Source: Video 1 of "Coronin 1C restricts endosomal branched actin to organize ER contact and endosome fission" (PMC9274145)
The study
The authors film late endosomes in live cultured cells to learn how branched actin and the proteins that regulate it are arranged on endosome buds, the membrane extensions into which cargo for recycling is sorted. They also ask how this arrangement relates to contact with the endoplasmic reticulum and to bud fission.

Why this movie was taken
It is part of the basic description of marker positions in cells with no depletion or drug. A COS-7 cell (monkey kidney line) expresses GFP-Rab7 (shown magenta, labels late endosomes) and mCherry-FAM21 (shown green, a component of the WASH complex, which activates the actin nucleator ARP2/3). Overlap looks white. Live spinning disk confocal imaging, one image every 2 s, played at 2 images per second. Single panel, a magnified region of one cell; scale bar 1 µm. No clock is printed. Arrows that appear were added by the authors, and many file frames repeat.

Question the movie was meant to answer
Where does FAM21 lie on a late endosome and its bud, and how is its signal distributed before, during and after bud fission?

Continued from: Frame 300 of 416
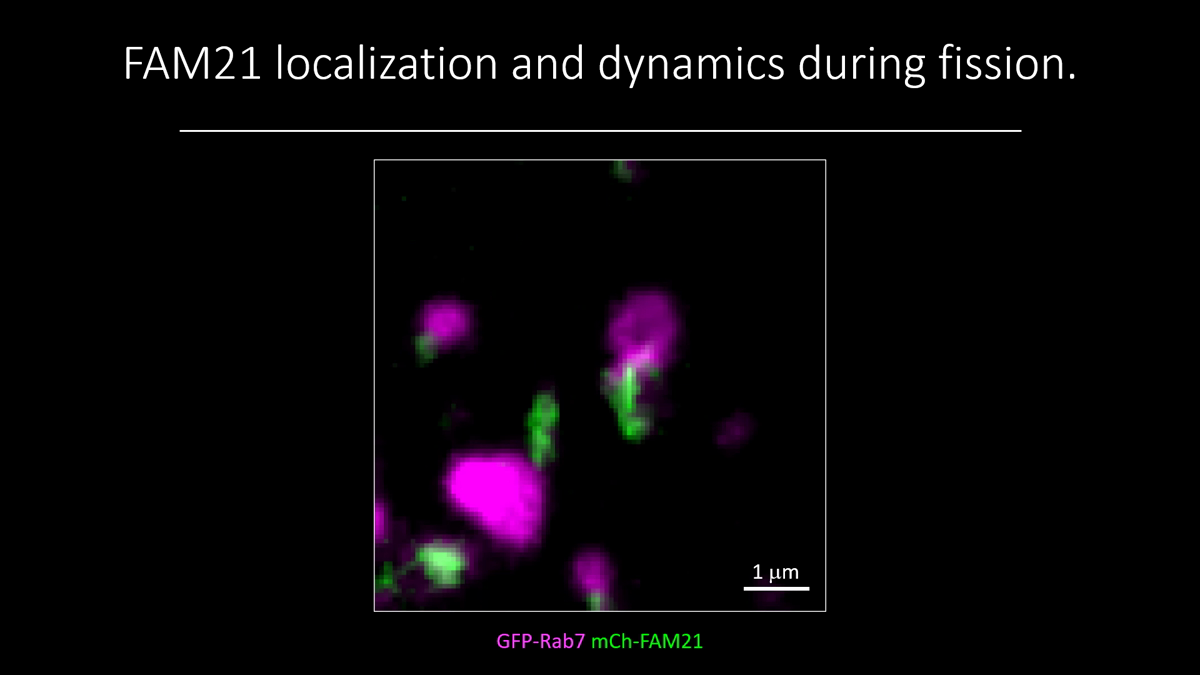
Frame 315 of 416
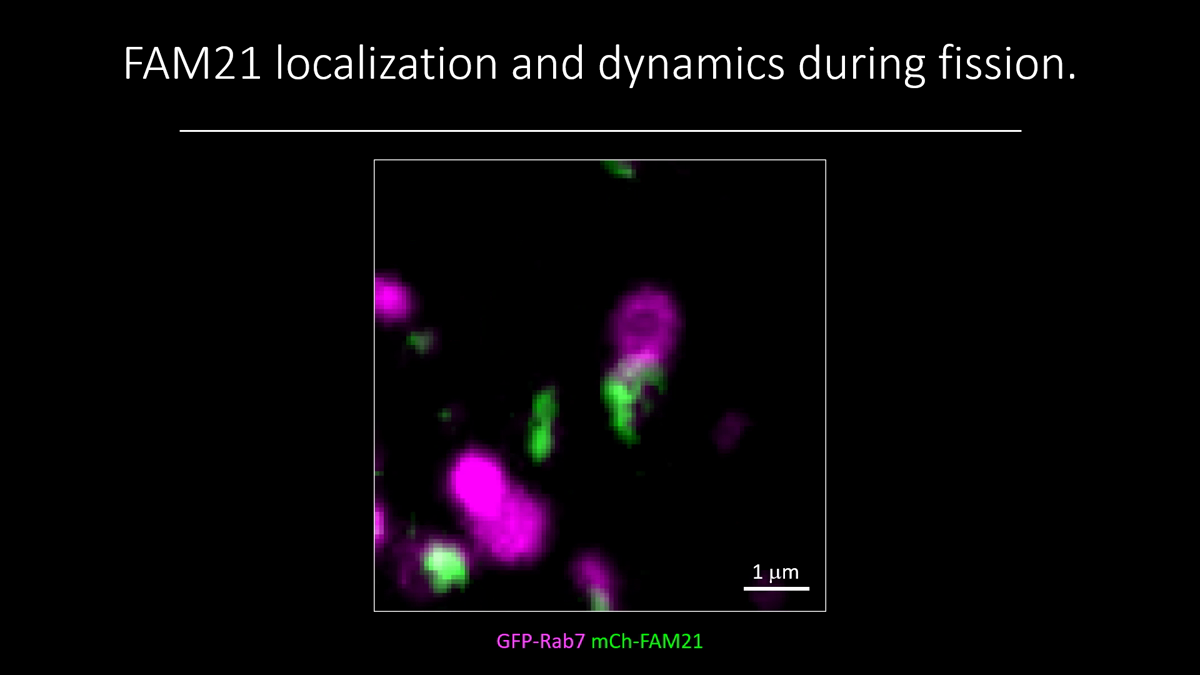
The main endosome keeps an active FAM21 domain after losing a bud. FAM21 spreads from the Rab7-rich base into a fork: the second bud's broad shaft, now merged with the leftover knob, and a shorter, weaker arm opposite. FAM21 at the base now stands at about twice its level just after the cut, so WASH is probably being recruited or gathered here again, while the vacuole stays largely free of the marker.

The free bud keeps its FAM21 in two lobes and separates again from the brightest Rab7 structure, so that contact was passing. That structure resolves into a bright and a dimmer body, favouring two touching endosomes. The crescent's strand has largely gone, weakening the tubule reading.

Near the edge, the small Rab7 endosome moves almost 1 µm in 2 s, a speed that fits a microtubule motor, and parts from the FAM21 patch it had only just touched. The patch stays where it was, with a trace of Rab7. Because the two lay apart before this brief meeting, their parting is better read as separate membranes touching and leaving than as a second fission.

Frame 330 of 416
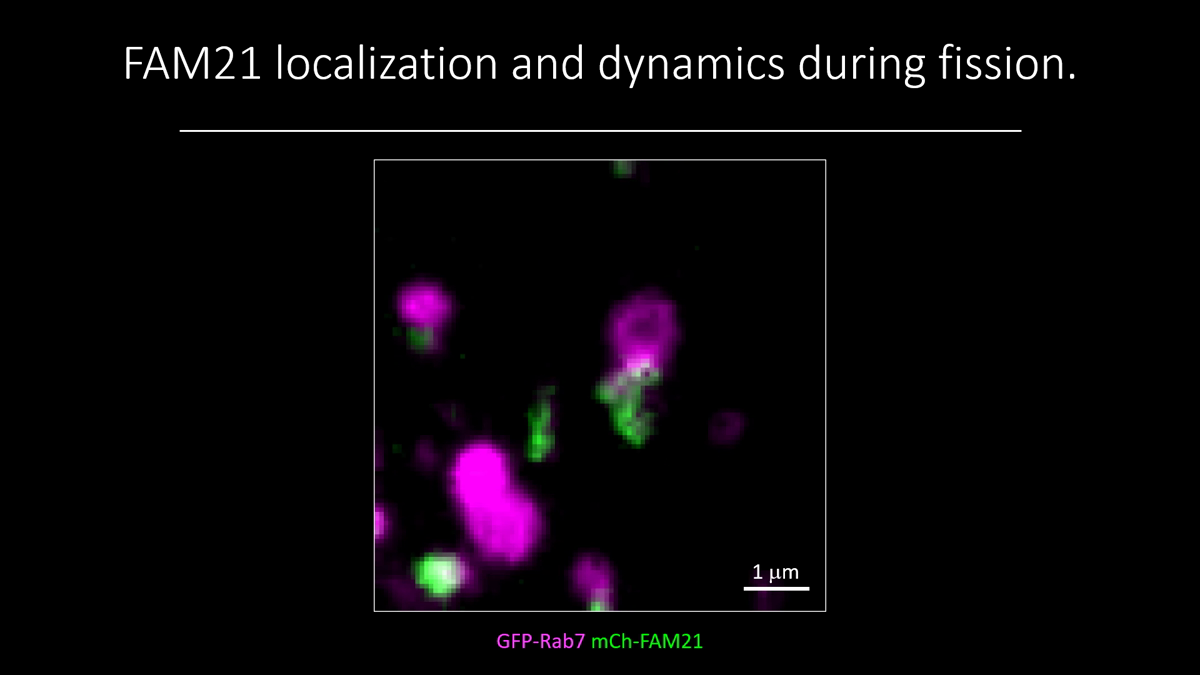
On the main endosome, the FAM21 domain is reshaped again while its overall amount at the base barely changes, so WASH is probably moving within connected membrane. A band overlapping Rab7 crosses the base and ends in a small knob, while the second bud hangs from it as a dimmer shaft with a broader tip. Knob and bud are separable again, so their merger was temporary, and the opposite arm has shortened. The gap to the free bud has now stayed open for 10 s.

The free bud keeps FAM21 without travelling, now tapered and faint toward the old break and stronger at the far end. FAM21 is thus still retained, but unevenly.

The small endosome near the edge swings back within 2 s and its lower side touches the FAM21 patch once more. The patch barely moved, and the two had lain apart earlier, so repeated touching by a moving endosome explains this best. A thin, undetected tether cannot be excluded, but nothing in the movie requires one.

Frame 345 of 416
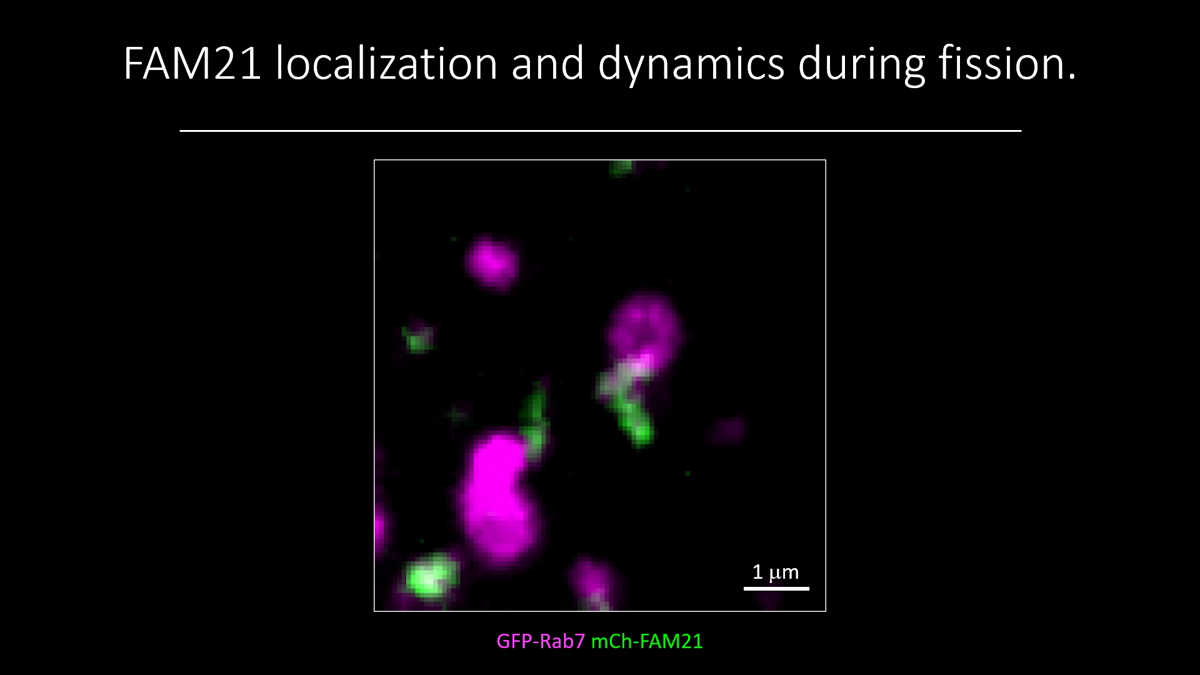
The main endosome keeps a working FAM21 domain after fission, and its second bud now appears to branch from the leftover knob instead of rising directly from the vacuole. In 2 s the base band and knob align into one oblique arm where Rab7 and FAM21 overlap. From this arm the bud extends as a slim finger, with stronger FAM21 toward its tip and weak Rab7 continuing along it. WASH is probably redistributing along connected tubules, although tilting could also change their outline.

The free bud still keeps FAM21 in two lobes across a dark gap. Its lower end touches the brightest Rab7 structure again as that structure bends toward it. The Rab7 rise there may be blur from the neighbour, so fusion is not shown.

Near the edge, the small Rab7 endosome moves over 1 µm away again, leaving the FAM21 patch where it was with a trace of Rab7. A second touch followed by a second departure fits passing contacts between separate membranes.

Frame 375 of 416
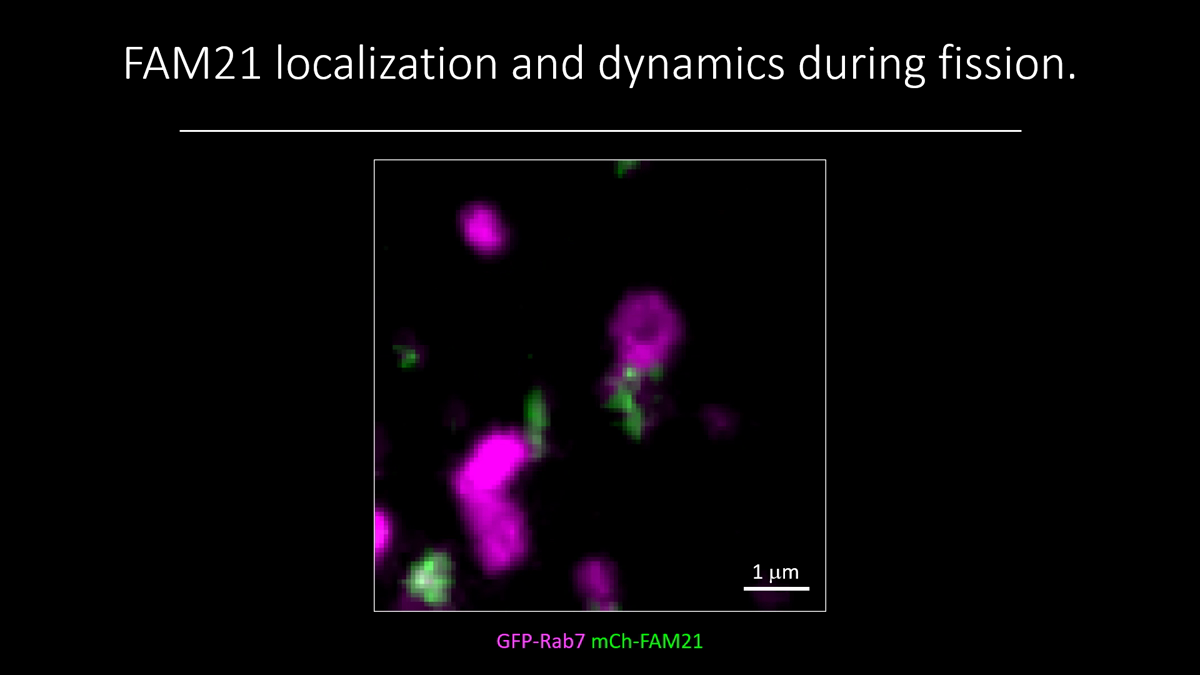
The main endosome keeps reorganizing its FAM21 domain after fission. Over 4 s, FAM21 first gathers as a band across the vacuole's base beside the Rab7-rich knob, then shrinks to small spots there, and the base ends with about half its former FAM21. The second bud becomes shorter, dimmer and patchy. A trace of FAM21 and weak Rab7 still lead from the bud to the base, so a second cut is not shown. WASH may be exchanging or sliding, but FAM21 also dims in the crescent compartment, so focus or bleaching could contribute.

The free bud still retains FAM21, now as one smooth finger instead of two lobes, so those lobes were probably not lasting domains. It remains against the brightest Rab7 structure, whose two bodies bend at their junction; this longer contact could be docking or simple crowding.

The small Rab7 endosome near the edge moves farther away, to roughly 2 µm from the FAM21 patch, which stays near where they met. The patch therefore persists without that endosome, as it did before they touched.

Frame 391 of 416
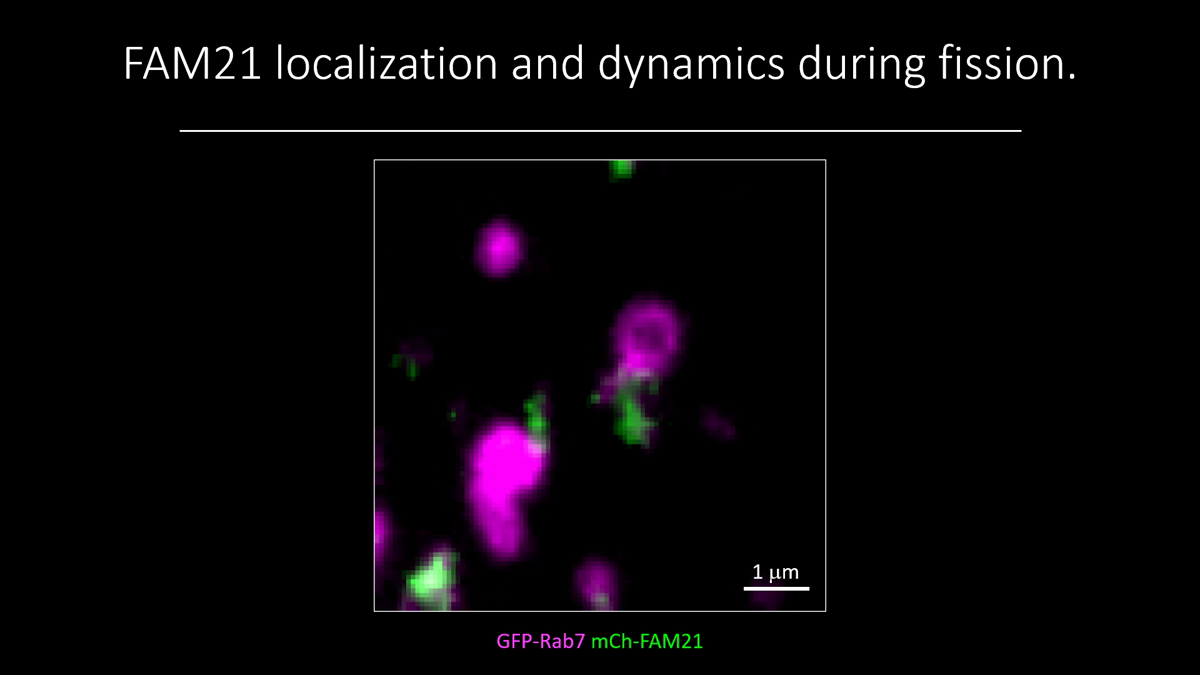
The second bud on the main endosome regains FAM21 along its shaft, so its dimming was not a lasting loss, but the base does not recover. In 2 s the bud broadens and its shaft brightens by about 30%. At the base, the small FAM21 spots spread into a weaker, diffuse band overlapping Rab7, with no more FAM21 in total. Weak Rab7 and FAM21 still join bud to base, so it is probably attached. A Rab7-rich side arm, probably the leftover knob, reaches out again to about 0.7 µm, close to the length of the stub just after the cut, with a FAM21 speck at its tip. The vacuole may therefore be drawing out a new tubule from the same site. WASH is probably still exchanging or sliding here. FAM21 also brightens in the crescent compartment, which makes bleaching a poor explanation for its earlier fading there.

The free bud keeps FAM21 but becomes shorter and ragged. The brightest Rab7 structure shifts and broadens against it, and the markers overlap at the bud's lower end. Docking or early fusion is possible, but stacked, unresolved membranes would look alike.

The small Rab7 endosome stays about 2 µm from the FAM21 patch, now fainter and split into specks.

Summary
Late endosomes sort recycling cargo into buds. FAM21 places the WASH complex there, where in other work it activates ARP2/3. At the start, the main Rab7 vacuole carries FAM21 only at its tapered base and on two buds. For 18 s (frames 1–137), FAM21 shifts along the thinner bud while a Rab7-bearing stalk holds it to the vacuole. In the last seconds FAM21 clears from the stalk before its membrane thins. At 20 s (frame 152) the tubule has lengthened by about half a micron, with FAM21 on both sides of a thin neck. At 22 s (frame 201) the neck is gone, so the cut falls within one 2 s step; the long holds on arrowed images repeat single time points. Over the next 18 s the gap stays open. The stub shortens from about 0.6 to 0.3–0.4 µm and later extends again, while FAM21 at the base roughly doubles and then falls back. The second bud probably stays attached. The free bud keeps FAM21 and moves only about 0.2 µm net. Motors, ER and actin are not labelled, so what pulled and cut the neck is unknown.

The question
Partly answered. Before fission, FAM21 lies at the endosome's base and along the bud, and is largely absent from the rest of the vacuole (frames 1–137). Just before the break it forms two pools flanking about half a micron of neck with no detectable FAM21 (frame 152). Afterwards both membranes keep FAM21: the vacuole-side stub and the detached bud (frames 201 and 243), with retention on both through frame 391. This differs from companion movies of the same study, where ARP3 and actin stay with the vacuole, so FAM21 on a membrane does not by itself mark branched actin. The distribution is clear, and the lasting gap makes fission convincing. However, this is one event, imaged every 2 s in what appears to be one plane, so the moment of cutting is missed, and stretching or focus could partly explain the sparse neck.

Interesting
1. The second bud holds FAM21 throughout yet is not seen to leave. FAM21 may be insufficient for fission, with tension or ER contact also needed; in other work, loss of WASH or FAM21 did not prevent ER recruitment or fission (reviewed in PMC10243584). Fairly sure of its persistence and, from its continuous weak Rab7, of its attachment. Test: add an ER marker, image volumes faster, and compare many buds.

2. The free bud keeps FAM21 and weak Rab7 but barely travels, and touches the brightest Rab7 structure repeatedly, whereas the bud in the companion ARP3 movie moves several microns within seconds. It could be docking, lack a motor, or be crowded in. Actin built by its own WASH is less likely if ARP3 stays behind here too. Sure of retention; fusion is unproven. Test: label ARP3, cargo and microtubules together with FAM21, and photoactivate bud membrane to detect mixing.

3. FAM21 at the vacuole's base recovers within 8 s of the cut, then halves, while a Rab7-rich arm grows back to about 0.7 µm where the stub was (frames 201–391). One site may make successive buds as WASH exchanges. Moderate confidence, since FAM21 elsewhere dims at the same time and focus could contribute. Test: photobleach FAM21 at the base and on the bud after fission, and follow the site for several minutes in volumes.

